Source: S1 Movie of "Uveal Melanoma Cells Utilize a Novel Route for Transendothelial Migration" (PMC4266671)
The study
The authors use a culture model to ask how human uveal melanoma cells, from a cancer of the eye, interact with and cross the layer of endothelial cells that lines small blood vessels. They put melanoma cells on monolayers of primary human dermal microvascular endothelial cells, grown on soft fibronectin-coated polyacrylamide hydrogels, and film them live at 37°C.

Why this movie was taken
It is part of the basic description of the two cell types together, without blocking antibody or gene knockdown. Two panels, labelled in the frames, show two melanoma lines on endothelial monolayers: 92.1 (left) and OCM-1A (right). Imaging is transmitted-light DIC (grey relief), with no fluorescent marker, so no colour separates melanoma from endothelial cells. One frame every 12 s; 450 frames would span about 90 min if none were dropped. No clock is printed, and the time of the first frame relative to melanoma cell addition is not stated. Scale bar (right panel) 50 µm.

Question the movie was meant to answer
What do melanoma cells do after meeting an endothelial monolayer, where do they interact with it, do their shape and position change, and do the two lines differ?

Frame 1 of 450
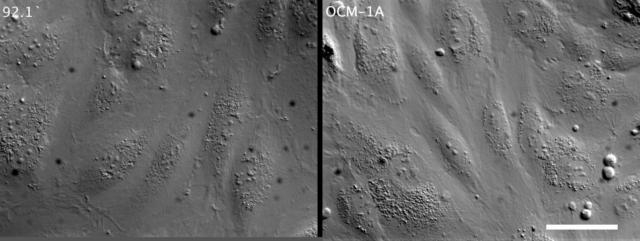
The endothelial cells form a thin, apparently continuous sheet in both panels, and few if any melanoma cells can yet be recognised on it. Each endothelial cell is thickest and most granular around its nucleus, where organelles and vesicles crowd, and flattens into smooth, nearly featureless cytoplasm toward its neighbours. Some cells are elongated and roughly aligned, while others are broad. Their borders are hard to trace because DIC shows gradients in optical thickness, not junction proteins.

In vessels, VE-cadherin and PECAM-1 hold such cells together, while integrins anchor them to matrix, here fibronectin on a compliant gel. A tumour cell leaving the blood must adhere to the sheet, then pass between cells or, less often, through one. Leukocytes usually crawl and squeeze through within minutes; tumour cells are often slower and may instead insert into the monolayer and spread. The experiment asks which course 92.1 and OCM-1A cells take.

In the OCM-1A panel, a thick, strongly refractile body at the left edge could be an arriving melanoma cell or a retracting endothelial cell. The paired spheres, about 8–9 µm across, seem small for intact melanoma cells and are probably blebs or debris. Identity will have to come from behaviour: settling, protruding and flattening.

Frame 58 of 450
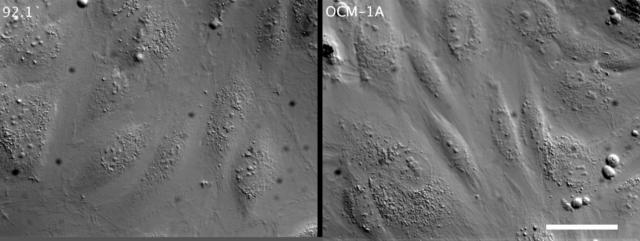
The endothelial sheet stays closed and attached over these roughly 11 minutes while its cells remodel their edges; I see no melanoma cell settling and spreading in either panel. In the OCM-1A panel, several slender cells gain steeper, sharper flanks, most clearly in the later part of the interval, and fine folds appear where the thick body at the edge meets its neighbour. Actomyosin tension pulling on junctions and on the compliant gel could thicken these margins, though a slight focus change may add to the relief. No gap opens, so this looks like tension and edge movement within the sheet, not retraction.

Small spheres drift past in the medium, and a few lodge near the upper right of that panel. The large pair stays round without protrusions, and the lower cluster only rearranges, one member becoming irregular. This fits loosely attached blebs or debris better than spreading tumour cells.

The 92.1 panel is quieter, with small shifts in cell outline and perinuclear granules. Without identified melanoma cells, this difference says nothing yet about the two lines.

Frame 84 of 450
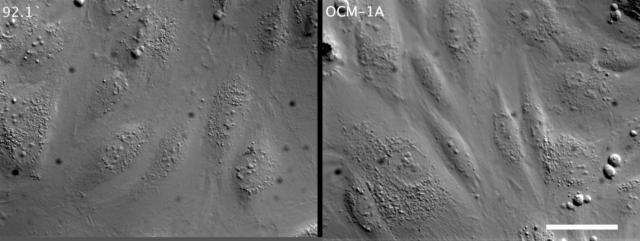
The endothelial sheet holds together over these roughly 5 minutes while its cells keep moving their contents. In the broad OCM-1A-panel cell, perinuclear granules reshuffle over short distances, but the oval nucleus and its nucleoli keep their place. This fits motor-driven vesicle and organelle traffic along microtubules, with actin probably adding small jostling, in a living cell that stays well spread.

The slender cells in that panel keep their steep flanks, and one of the neighbouring pair on the right looks shorter and plumper by the end, so the thickening suggested earlier continues modestly. Contraction could do this, with some help from focus. I called these cells endothelial, but without a marker they could also be melanoma cells already lodged in the layer.

In the 92.1 panel, fine strands become clearer around a small body near the top edge, perhaps thin protrusions or retraction fibres. The OCM-1A-panel spheres still do not spread. No transmigration is visible.

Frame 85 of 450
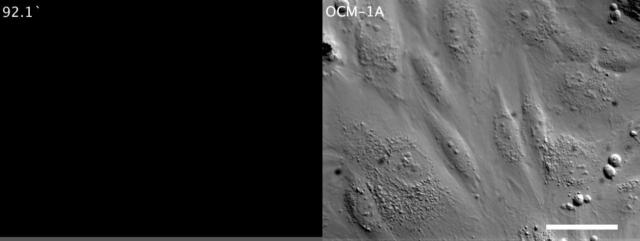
The OCM-1A co-culture does not visibly change over this 12 s step. Its slender cells keep their steep flanks, the broad cell keeps its nucleus and perinuclear granules in place, and the spheres remain round. That is expected, because junction remodelling, spreading and tumour-cell insertion usually take minutes or longer.

The 92.1 panel goes blank all at once, which is a missing image or the end of that recording and not cell death or detachment. Up to the last image, about 17 min in, the cells there were flat and granular, with no sheet-wide rounding or gap opening to foreshadow a loss.

If the panel stays blank, the 92.1 record will hold no clear case of a melanoma cell settling, spreading or crossing. Such behaviour could be slower than 17 min, or the melanoma cells could already lie unrecognised in the layer. Later OCM-1A behaviour would then have no time-matched 92.1 comparison.

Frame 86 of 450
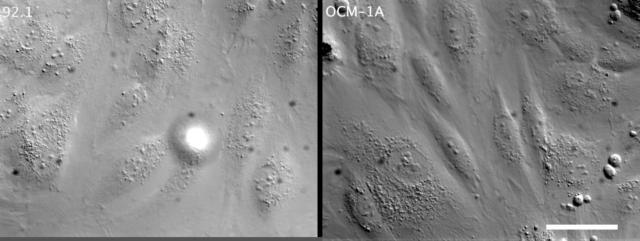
A probable melanoma cell now sits on or just above the endothelial sheet in the 92.1 panel, the first convincing candidate in this movie. Its bright core is about 17 µm across, roughly twice the width of the OCM-1A-panel spheres, and suits a detached tumour cell held round by cortical actomyosin tension. The cell is blurred and haloed while the endothelial granules nearby are sharp, so most of its body lies above the monolayer. No protrusion or flattening is visible, and firm adhesion cannot be judged from one image. If it is touching the sheet, adhesion receptors may be starting to engage near a granular endothelial cell body, but DIC cannot show whether a junction lies beneath.

The endothelial cells around it remain flat, with no gap. The blank image was therefore a break, not the end of the 92.1 record as I had allowed; melanoma cells may have been added during it, so the elapsed time is uncertain. The OCM-1A co-culture is unchanged.

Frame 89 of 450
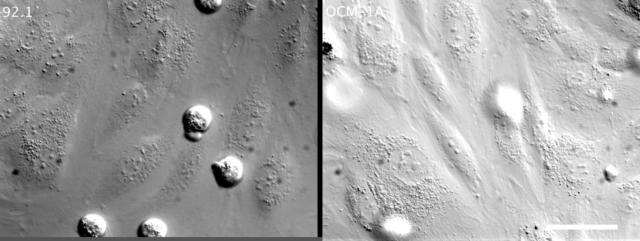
Melanoma cells have now arrived in both co-cultures, and the 92.1 cells are already deforming on the endothelium. Five round, granular 92.1 cells, the complete ones about 20 µm across, come into focus and then barely shift over some 24 s, so they have settled, though firm adhesion is unproven. The central cell starts with a small bump at its margin and ends with a smooth, dome-like bulge. Its neighbour grows an angular corner. The dome looks like a bleb, probably membrane lifted off the cortex by actomyosin-driven pressure; the corner could be a bleb or an early actin-based protrusion. Neither shows entry into the sheet, and no gap opens.

Bright, defocused bodies appear over the OCM-1A-panel endothelium only in the last image, probably melanoma cells still above it. Most small spheres vanish at once, as if washed away, supporting loose debris. The earlier period now looks like a pre-addition baseline, so the slender cells I suspected were melanoma are probably endothelial. The lines' timing is offset.

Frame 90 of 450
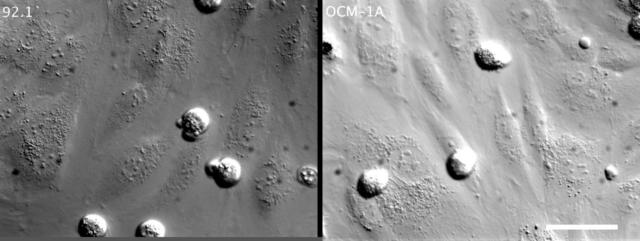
OCM-1A melanoma cells now rest on or just above the endothelium, while the 92.1 cells keep blebbing. Three OCM-1A cells, roughly 20–25 µm across, and part of a fourth at the panel edge have replaced the blurred bodies; they probably sank or drifted, though individuals cannot be matched and a slight focus change may help sharpen them. Two of the complete cells are rounded and one is oval, with no clear spreading. One overlies a slender endothelial cell beside its visible nucleoli, so first contact here seems to be over the cell body; DIC cannot exclude a nearby junction.

In the central 92.1 cell, the dome loses its clear, smooth cap and shrinks to a low bulge while small bumps form on another side, and its neighbour's corner becomes a rounded bulge. This favours blebbing over an actin-driven protrusion: pressure lifts membrane off the cortex, then actomyosin reassembles and pulls it back. Rolling of a loosely attached cell could also relocate a bulge. The endothelium shows no gap in either co-culture, and no melanoma cell has visibly entered it.

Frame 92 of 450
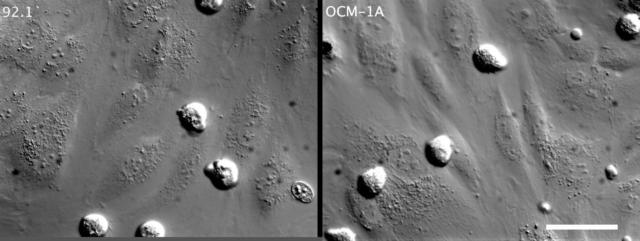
The OCM-1A cells differ in how well they hold to the endothelium. One slides about 18 µm in 24 s, off the nuclear region of its slender endothelial cell, while the melanoma cell over the broad endothelial cell stays put and the oval one barely shifts. That is far too fast for crawling. A cell and a small sphere farther right drift the same way and also slow, so residual flow after addition probably carries loosely bound cells. The slowing could be fading flow or new adhesive bonds. My earlier contact over the cell body was therefore not lasting adhesion, and the uncovered endothelial cell looks intact.

The two central 92.1 cells stay nearly in place while small blebs and indentations change at their margins within 12 s, as expected of active cortical contraction. A flatter, vesicle-filled body nearby drifts about 11 µm and becomes oval; its low relief suggests a damaged cell, not a spreading one. No melanoma cell visibly spreads or enters either layer.

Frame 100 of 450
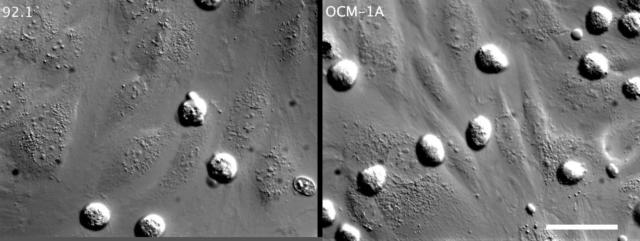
The OCM-1A cells are still raining onto the endothelium, and loosely held ones come to rest while others land. Over these roughly 96 s at least six more settle, mostly in the second half. One is a defocused glow above the sheet and then, one image later, a sharp cell beside the nucleus of a slender endothelial cell. The cell that had been sliding moves only about 6 µm more and stops, as does a drifting small sphere. Because cell and debris stop together, fading flow explains the arrest better than new adhesive bonds.

The 92.1 cells keep blebbing: protrusions on the two central cells appear, vanish and re-form elsewhere within 12–24 s. Their small common shift seems shared with the endothelium, so it is not crawling. OCM-1A cells look smoother, but line, handling or time since addition could explain that.

No melanoma cell clearly spreads or enters. A curved bright rim newly seen near the OCM-1A panel's right edge is probably another cell still falling, because a similar rim near the left edge gave way to a sharp, settled cell nearby within 12 s.

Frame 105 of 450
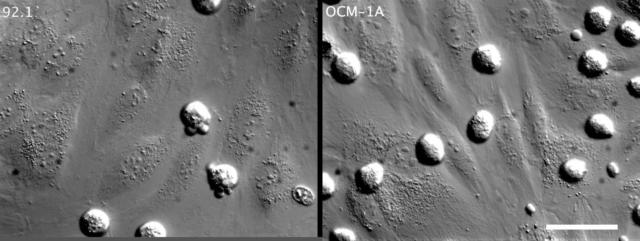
The 92.1 cells intensify their blebbing without gaining any visible hold on the endothelium. The upper central cell loses its single bleb and becomes nearly smooth within about 24 s. By the end of the minute, both central cells carry clusters of small, round blebs on their lower sides. Repeated local failure of membrane-cortex attachment under actomyosin pressure would explain this; recent detachment, early damage or adhesion signalling could each promote it. The two cells move with the underlying endothelium, so this displacement is field drift, not crawling. The vesicle-filled oval body now shares that shift too, so its earlier independent drift has stopped.

In the OCM-1A co-culture, the curved rim is replaced within 12 s by a sharp melanoma cell nearby, as expected of a cell settling through the medium. This cell keeps a blunt corner, and the one near the panel's upper centre becomes rounder, but neither spreads. Both lines remain on top of closed endothelium, with no visible entry.

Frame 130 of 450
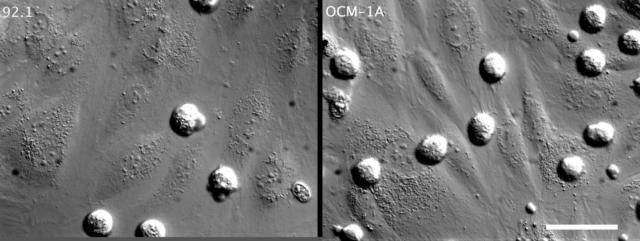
The OCM-1A cells have begun deforming too, so the smoother outlines I noted earlier were at least partly a matter of time, not a fixed difference between lines. Over these 5 minutes, the cell near the upper centre extends a blunt point, shifts about 7 µm, mostly early, and then rounds up. The point could be a bleb or a brief actin-based protrusion, and the shift could be rolling. A fan of fine, straight strands sharpens within about 90 s across the roughly 25 µm between this cell and the OCM-1A cell below it, and stays. The strands could be thin actin-based protrusions or adhesive fibres of either cell, or tension folds in the endothelium under them; DIC cannot tell.

A right-hand cell loses its blunt corner, then becomes two-lobed. Uneven cortical contraction or a large bleb is likelier than division, since no mitotic stage is recognisable.

The upper central 92.1 cell cycles from clustered blebs to a rounder body with one large bleb, moving about 7 µm over nearly stationary endothelium, so its attachment is weak or changing.

A granular, irregular body arrives beside the OCM-1A panel's left edge and stays, possibly a damaged cell. No melanoma cell flattens into either layer, and no endothelial gap opens.

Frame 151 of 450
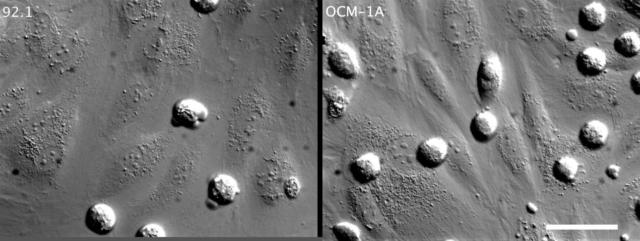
An OCM-1A cell makes the first lasting change from round to spread, suggesting that it is gaining a hold on the endothelium. The upper-central cell stretches from about 20 µm across to roughly 32 × 17 µm over 4 minutes. It is elongated by about 80 s, then keeps lengthening, mainly at its lower end, where relief falls and internal detail appears. Unlike a bleb, this extension persists. Actin polymerisation and new integrin bonds probably drive it. Its lower end advances along the fine strands toward the next OCM-1A cell, parallel to the slender endothelial cells, so it may be following those strands, a border or a ridge. DIC cannot show whether its leading end lies on, between or beneath endothelial cells; no gap opens.

The cell at the panel's left edge also looks broader and lower, perhaps starting to spread, whereas the two-lobed right-hand cell becomes round again, further weakening division.

Both central 92.1 cells keep cycling blebs without lasting elongation. A difference is emerging, but the offset timing limits comparison. The vesicle-filled body shifts about 6 µm and narrows, so it is still loosely held.

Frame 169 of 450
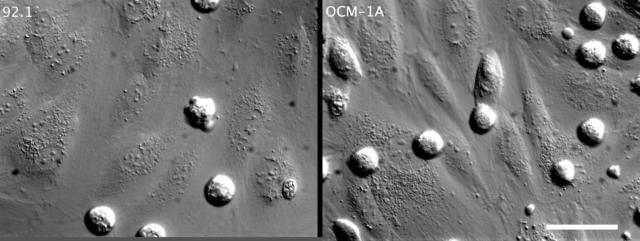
The OCM-1A cells are shifting from resting on the endothelium to spreading over or into it. Over these 3.6 minutes the upper-central cell grows steadily to about 38 × 20 µm, its relief falls and fine internal texture appears, supporting the persistent extension noted earlier. The left-edge cell now also spreads: it becomes spindle-shaped with a pointed lower end. A cell at the lower-left corner flattens at one side too. Integrin adhesion coupled to actin assembly probably pulls these cells down, but DIC cannot tell whether their edges lie above or beneath the endothelium, and no gap opens. Most other OCM-1A cells stay round; two shift 5–6 µm while the sheet barely moves, so they may still be loosely held.

The upper central 92.1 cell keeps blebbing and wobbles several micrometres without elongating. Its lower neighbour loses its blebs over the last minute or so and becomes smooth, so its blebbing was reversible rather than progressive damage. Neither visibly gains a hold.

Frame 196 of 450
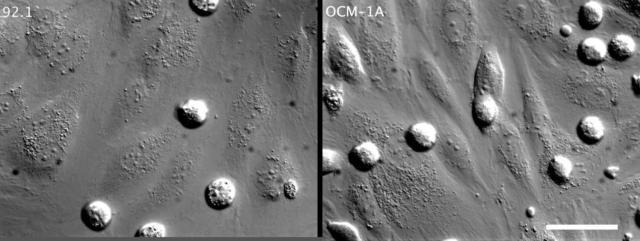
More OCM-1A cells begin to take hold of the endothelium over these 5.4 minutes, while the 92.1 cells still do not spread. The upper-central OCM-1A cell stays elongated, and its outline grows more angular and its relief lower, so spreading now shows more as flattening than lengthening. The left-edge cell extends into a longer spindle. A cell partly outside the field pushes a broad, blunt front over the layer, though it could simply be moving in. The round cell touching the upper-central one shifts about 4 µm toward it and keeps a small pointed lower end from about mid-interval, perhaps an early adhesive protrusion. Integrin-linked actin assembly could drive these changes, but whether any edge lies beneath endothelium remains unresolved. Another round cell moves about 7 µm, so firm attachment is uneven.

The upper central 92.1 cell swaps clustered blebs for one blunt projection, retracts it within about 48 s and blebs again, shifting some 6 µm. Its smooth lower neighbour shows more internal vesicles, from slight flattening or focus. No endothelial gap opens.

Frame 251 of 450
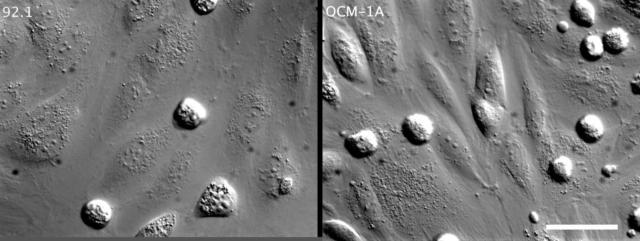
The 92.1 cells now take hold of the endothelium too, so the line difference I saw emerging was at least partly one of timing. Over these 11 minutes the smooth lower-central cell changes from a sphere about 21 µm across to a roughly triangular body about 30 µm wide. One side flattens within about 4 minutes, then straight edges and corners persist while vesicles and a clearer region with two large nucleoli, probably the nucleus, come into view. Adhesions probably anchor the corners, with cortical tension straightening the edges between them. The 92.1 cell at the lower border also flattens and tapers; the upper-central one keeps blebbing.

The OCM-1A cell touching the elongated one loses its dome and becomes low and angular. A smooth zone about 8 µm wide opens between its body and the granules of the slender endothelial cell beyond, whose body moves about 5 µm away while its neighbours drift slightly the opposite way. The melanoma cell's thin margin is probably pushing that cell back or spreading over its edge. The left-edge cell broadens behind a thin lower fringe, and the blunt-fronted cell below it sinks almost to the relief of the sheet. Other OCM-1A cells stay round, some newly blebbing. No bare hole is recognisable.

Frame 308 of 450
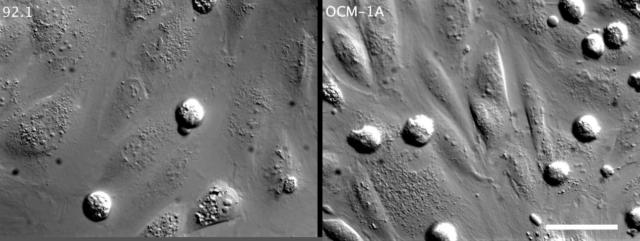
An OCM-1A cell now appears to be taking ground from the endothelium. The lower cell of the touching pair gradually loses its raised outline, and the granular edge of the slender endothelial cell ahead of it backs away by about 10 µm in 10 minutes, then by about 4 µm more in the last minute. The smooth zone between them widens to about 15 µm and is continuous with the melanoma cell, so it is probably a thin lamella built by actin and held by integrins as the endothelial edge yields. In human umbilical vein endothelium, cancer cells likewise displace neighbouring endothelial cells and spread into the space [PMC4183660]. Spreading over a thin endothelial edge could look similar. The elongated partner also flattens, keeping one sharp flank.

The lower-central 92.1 cell lengthens to about 37 µm. Its vesicles crowd one end, while the smooth end holds a rounded nucleus with two prominent nucleoli and only a narrow thin margin beyond it. The 92.1 cell at the lower border flattens further, and the upper-central one still cycles blebs.

Most other OCM-1A cells stay round. One near the upper right shifts about 7 µm together with a small sphere, which suggests passive carriage rather than crawling.

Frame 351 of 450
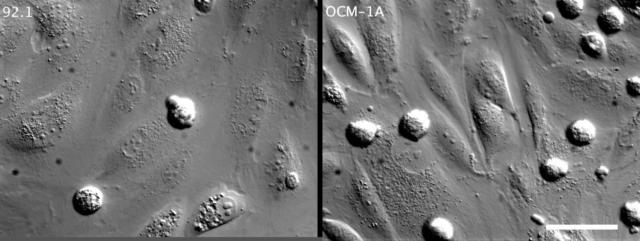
The slender endothelial cell ahead of the OCM-1A pair recoils, and the melanoma margin holds its ground. In the first 1.6 minutes the endothelial granular edge jumps about 7 µm, then creeps a few micrometres, while its neighbours barely move. That speed suits a junction or adhesion giving way under tension. The lower melanoma cell's lamella ends about 10 µm short of the retreated granules, and the strip between is featureless: thin endothelial cytoplasm or uncovered gel, so I cannot call the sheet closed here. A sharp step appears between the paired cells, and the beaded strand beside it may be a stretched, retracting margin.

In the 92.1 panel, an endothelial cell away from the recognised melanoma cells also bunches its granules, leaving a bright fold and thin fibres, so endothelial contraction alone does not prove a melanoma effect.

Near the upper right, an OCM-1A cell changes from a dome to a lower body with a lasting corner, probably early spreading, while its round neighbour shifts about 11 µm. The lower-central 92.1 cell becomes a lens about 43 µm long, with a scalloped fold beside its nuclear end, perhaps a lifted endothelial edge or a ruffle. The upper-central one keeps blebbing. No completed crossing is visible in either line.

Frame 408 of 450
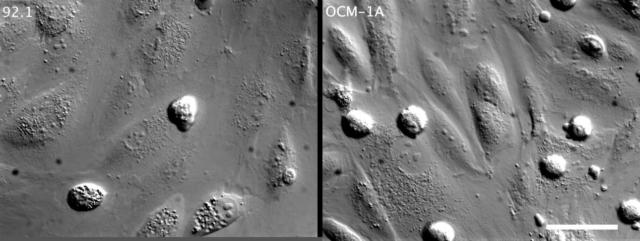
The OCM-1A pair keeps the ground it gained over these 11 minutes, while another 92.1 cell begins to take hold. The slender endothelial cell that recoiled stays back, so its retreat was not a brief twitch. The step between the paired cells softens and the upper cell's bright flank fades, mostly in the second half, leaving two granular regions within one low spindle-shaped outline. The step was therefore temporary, and relaxing tension or a shifting overlap would explain it. With the endothelial cell displaced, insertion between endothelial cells is now likelier than thin spreading on top, though DIC does not show which membrane lies uppermost.

The lower-left 92.1 cell gradually broadens from a sphere about 21 µm across to an oval about 27 µm long and shows more vesicles, probably as adhesions form. Its lens-shaped neighbour stays spread, while the upper-central cell still blebs.

The spreading upper-right OCM-1A cell becomes lower, but other round ones nearby drift out of view, so they were weakly held. Of the round cells left on the right, one grows a large cluster of blebs and is nearly smooth again within about 8 minutes, and another starts blebbing late. Attachment still differs greatly from cell to cell within each line.

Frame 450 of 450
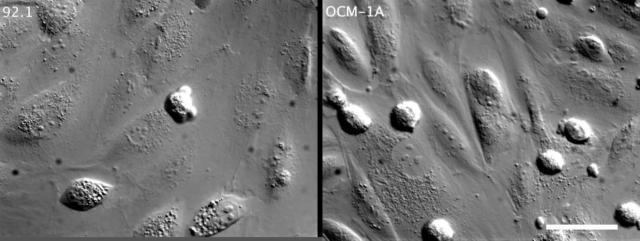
Melanoma cells of both lines end the movie still gaining footholds on the endothelium. The upper-right OCM-1A cell flattens steadily from about 25 to 33 µm long into a low lens with a rounded, nucleus-like centre. The lower-left 92.1 cell stretches from an oval about 27 µm long to a lens about 35 µm long, with one corner forming early and the other later, the course its already spread neighbour took. Adhesions probably anchor both ends. The upper-central 92.1 cell never stops blebbing.

The OCM-1A pair partly thickens again: the upper cell's flank steepens, mostly in the second half, and the pair narrows. The displaced endothelial cell does not return, so the pair has probably kept its place while actomyosin draws the cell body up around the nucleus. DIC cannot exclude margins rising over endothelial cells. A round right-hand OCM-1A cell broadens and shows internal detail. Another, beside the broad endothelial nucleus, shifts about 4 µm while its small lower point lags, perhaps a tether.

No complete crossing is visible. Three of the four 92.1 cells that can still be followed have spread, as have about half of the OCM-1A cells in view; so few cells and the offset timing prevent ranking the lines.

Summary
The endothelial cells start as a flat, closed sheet. After an image break at about 17 min, probably when melanoma cells were added, round melanoma cells settle on it (17–21 min; true elapsed time uncertain). Cortical tension keeps them round, and many bleb as pressure lifts membrane off the cortex. Loosely held cells slide, wobble or drift away. Others gain a hold: an upper-central OCM-1A cell elongates from about 26–30 min along fine strands toward its neighbour, and a left-edge cell becomes a spindle by 34 min. The neighbour flattens by 50 min and spreads a thin smooth margin. The endothelial cell ahead of it backs away by roughly 15 µm from about 39 to 61 min, then recoils about 11 µm in some 2 min and stays back. In 92.1, one cell becomes angular between 39 and 50 min, and another becomes a lens by 90 min, while the upper-central cell still blebs. Integrin adhesion coupled to actin assembly probably drives spreading, but no molecule is labelled. No melanoma cell is seen to complete a crossing.

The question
Mostly answered for shape, partly for site. Melanoma cells of both lines settle round (frames 89–105), then some flatten, elongate and approach the level of the sheet (OCM-1A: from 151; 92.1: from 206), while others stay round or bleb. First contacts include endothelial cell bodies, but one such cell slid off (frame 92). The spread OCM-1A pair lies along slender endothelial cells, one of which it appears to displace (196–351); this favours insertion into the sheet, at a border that DIC does not show. The pair's later thickening (408–450) need not mean leaving: in the study's S3 Movie, a flattened F-tractin-labelled OCM-1A cell contracts into a steeper DIC shape while its cross-section stays low. That movie also shows thin actin-rich sheets around a body that still looks domed in DIC, so spreading here may start earlier than seen. The lines overlap in behaviour; few cells and uncertain addition times prevent ranking.

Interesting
1. An endothelial cell retreats slowly and then recoils fast as a melanoma margin advances on it (frames 196–316). Confidence is high for the movement, moderate for a melanoma cause, because a 92.1-panel endothelial cell away from the recognised melanoma cells also contracts. A junction or adhesion may have given way; the strip left between the cells could be thin cytoplasm or bare gel. Cancer cells displace endothelial cells in another monolayer [PMC4183660]. Test: label VE-cadherin, endothelial membrane and melanoma F-actin, with traction microscopy.

2. One 92.1 cell blebs for over an hour while its neighbour stops blebbing by 34 min and later spreads. Adhesion may strengthen membrane-cortex attachment or redirect contractility. The contrast is clear, the cause unknown. Test: membrane and F-actin reporters, a viability dye, ROCK or myosin inhibition, and integrin blocking.

3. A spreading 92.1 cell packs its vesicles at one end and its nucleus, with two prominent nucleoli, at the other (frames 251–450). Confidence is high for the asymmetry, low that it means front–rear polarity, since the cell hardly travels. Test: label actin, centrosome and lysosomes, and ask whether either end predicts movement or insertion.

